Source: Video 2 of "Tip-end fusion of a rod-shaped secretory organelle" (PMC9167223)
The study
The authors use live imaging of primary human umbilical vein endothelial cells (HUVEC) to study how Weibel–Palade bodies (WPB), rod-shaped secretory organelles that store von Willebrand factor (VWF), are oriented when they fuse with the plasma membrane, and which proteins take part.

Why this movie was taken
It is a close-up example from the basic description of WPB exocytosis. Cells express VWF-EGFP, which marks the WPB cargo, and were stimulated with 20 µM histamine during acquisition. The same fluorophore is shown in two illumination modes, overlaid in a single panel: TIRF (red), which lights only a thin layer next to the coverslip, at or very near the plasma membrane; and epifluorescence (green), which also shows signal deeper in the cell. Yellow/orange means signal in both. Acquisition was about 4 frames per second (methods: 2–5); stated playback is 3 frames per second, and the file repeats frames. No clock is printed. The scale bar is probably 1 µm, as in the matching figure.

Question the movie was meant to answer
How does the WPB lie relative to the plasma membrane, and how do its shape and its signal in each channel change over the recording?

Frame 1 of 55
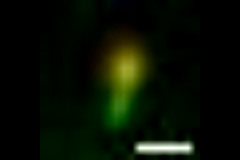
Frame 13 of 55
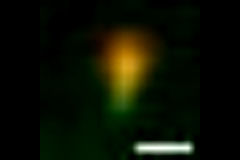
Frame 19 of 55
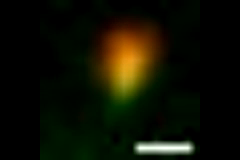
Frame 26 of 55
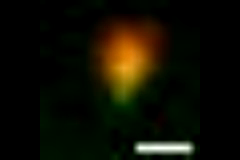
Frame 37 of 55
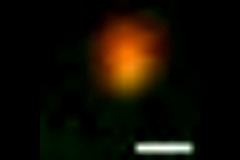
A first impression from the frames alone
Two states appear to coexist in one organelle: a swollen head and a still-narrow tail that is drawn in. Frames show: the near tip is already wider than the shaft in frame 1. It broadens further in frames 13–19, while the trailing part stays narrow and shortens until it is blunt by frames 31–38. The body does not swell evenly along its length. Established knowledge: parallel VWF tubules held by low pH and calcium give the rod its shape, and neutralisation disorders them. Protons and small ions should equilibrate along a 1–2 µm lumen in far less than one acquisition interval, so diffusion of the pH change alone should not leave a narrow tail for several images. Inference: disordering of the tubules may spread as a front from the pore end, limited by tubule mechanics or calcium release. Alternatively, membrane tension or an actin-based push may drive still-ordered cargo into the head. A rod rotating in depth could mimic part of this.

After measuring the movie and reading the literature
Fusing storage rod rounds up from one end
In one filmed storage organelle, the tip that fused with the cell surface broadened first while the far end stayed narrow for under a second before being absorbed, a behaviour the source paper already describes.

First, what could not be tested. The proposed cause, a front of tubule disordering spreading from the pore, needs a lumenal pH sensor, a membrane label, actin or myosin inhibition, fast 3D imaging and many events. None exists in these files, so the mechanism is untested.

The shape observation holds in 1 of 1 event in this movie. Its 55 frames contain nine distinct images, about 0.25 s apart by the matching figure. In epifluorescence, width 12-18 pixels from the deep end stays 0.38-0.47 um through four images, while the head side grows from 0.51 to 0.64 um. The tail reaches 0.53-0.56 um by frame 31 and 0.60 um by frame 37. The deep end retreats and aspect ratio falls from 2.88 to 1.22. A blurred rod with one brighter half keeps constant width.

Several measurements temper this. Six pixels from the end, widths scatter between 0.40 and 0.52 um over those four images; at 30 pixels widening has begun by frame 19. Tail width is close to the blur limit. Early length is unchanged by a low threshold but shorter at half maximum, so whole-body movement is possible, not shown. The tail's TIRF/epi ratio rises when measured from its retreating end but not steadily at a fixed position; tilt in depth is therefore unsupported rather than excluded. VWF-EGFP marks cargo, so part of the wide head could be VWF outside the cell.

Repeats: 0 of 4 other fusions, in 2 movies, show a clear timed head-and-tail stage. Video 5 is too coarse in time. Video 1 is sampled every third frame; one fusion rounds within about two samples, one widens along its length, and one looks tapered but never rounds. These are weak negatives.

The paper already reports the finding: the part distal to the pore "often retained its elongated shape for a few seconds before collapsing into the fusion spot". Fig. 1D shows this same event with an earlier thin rod absent from the decoded movie, so frame 1 is probably already fused.

The nearest independent work opened, PMC4169479, describes 30-200 ms of retained rod shape, then spheroid collapse as tubules disorder. The source Discussion also names an actin push.

Verdict: a real one-event shape change, already in print; only the numbers are added. The front idea remains a hypothesis, about 12%.

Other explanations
1. Tilt or rotation in depth, 12%. Tilting upright would shorten the projection and should lower the tail's TIRF/epi ratio. At 12 px from the deep end it rises 0.21, 0.51, 0.59, 0.76, 1.14, 1.48. Against my reading: that point moves headward as the tail retreats. At fixed y=97 the ratio is about 0.64, 0.83, 0.70, 0.76 (from a check peaks), no steady rise. It does not fall either, so tilt is unsupported but not excluded; scattered light and clipping weaken the test.

2. Blur or brightness, 5%. Against: constant width in the blur model. Defocus was not modelled.

3. VWF released outside the cell makes part of the wide head, about 40% as a contributor (not exclusive). For: frame 37 TIRF width 43-44 px against epi 36-40 px, side lobe from frame 31. Against: TIRF and epi blur may differ. VWF-EGFP does not mark the membrane, so swelling of the organelle itself is not shown.

4. Actomyosin push: untested here. The source reports rings at about 20% of sites, with weak rings probably missed.

5. Motion of an unfused body, under 3%. Against: TIRF gain, rounding, and the earlier thin rod in Fig. 1D.

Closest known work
Nearest: PMC9167223 (source, opened): same event, same statement. Left as new here: only width and length measurements of one event.

PMC4169479 (opened at passages): rod shape retained 30-200 ms after fusion, then collapse to a spheroid as tubules disorder, with more than twofold surface swelling. Same: rod-to-sphere and the tubule explanation. Differs: faster, and no head/tail coexistence in the passages read.

PMC3843139 (opened at passages): cylinder-to-sphere on fusion, linked to membrane tension; no asymmetric stage in passages read.

PMC6166140 (opened at passages): actomyosin ring aids VWF release; relevant to the push rival.

PMC10003102 (opened at passages): rounded bodies contain disordered tubules.

Search hits not opened: PMC8794916, PMC7442956, PMC5558267.

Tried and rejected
Brightness-made width: rejected by the blur model. Tilt: tested with TIRF/epi ratio; not supported, not excluded. Video 5 as a negative: rejected, interval too coarse. Video 1 lower-middle as a negative: weak, sampling every third frame. My earlier statement that length did not change in the first interval: withdrawn as general, because half-maximum length falls. My earlier statement that the tail ratio shows approach to the coverslip: weakened by the fixed-position values. A check lost its measurements to truncation and was rerun as a check.

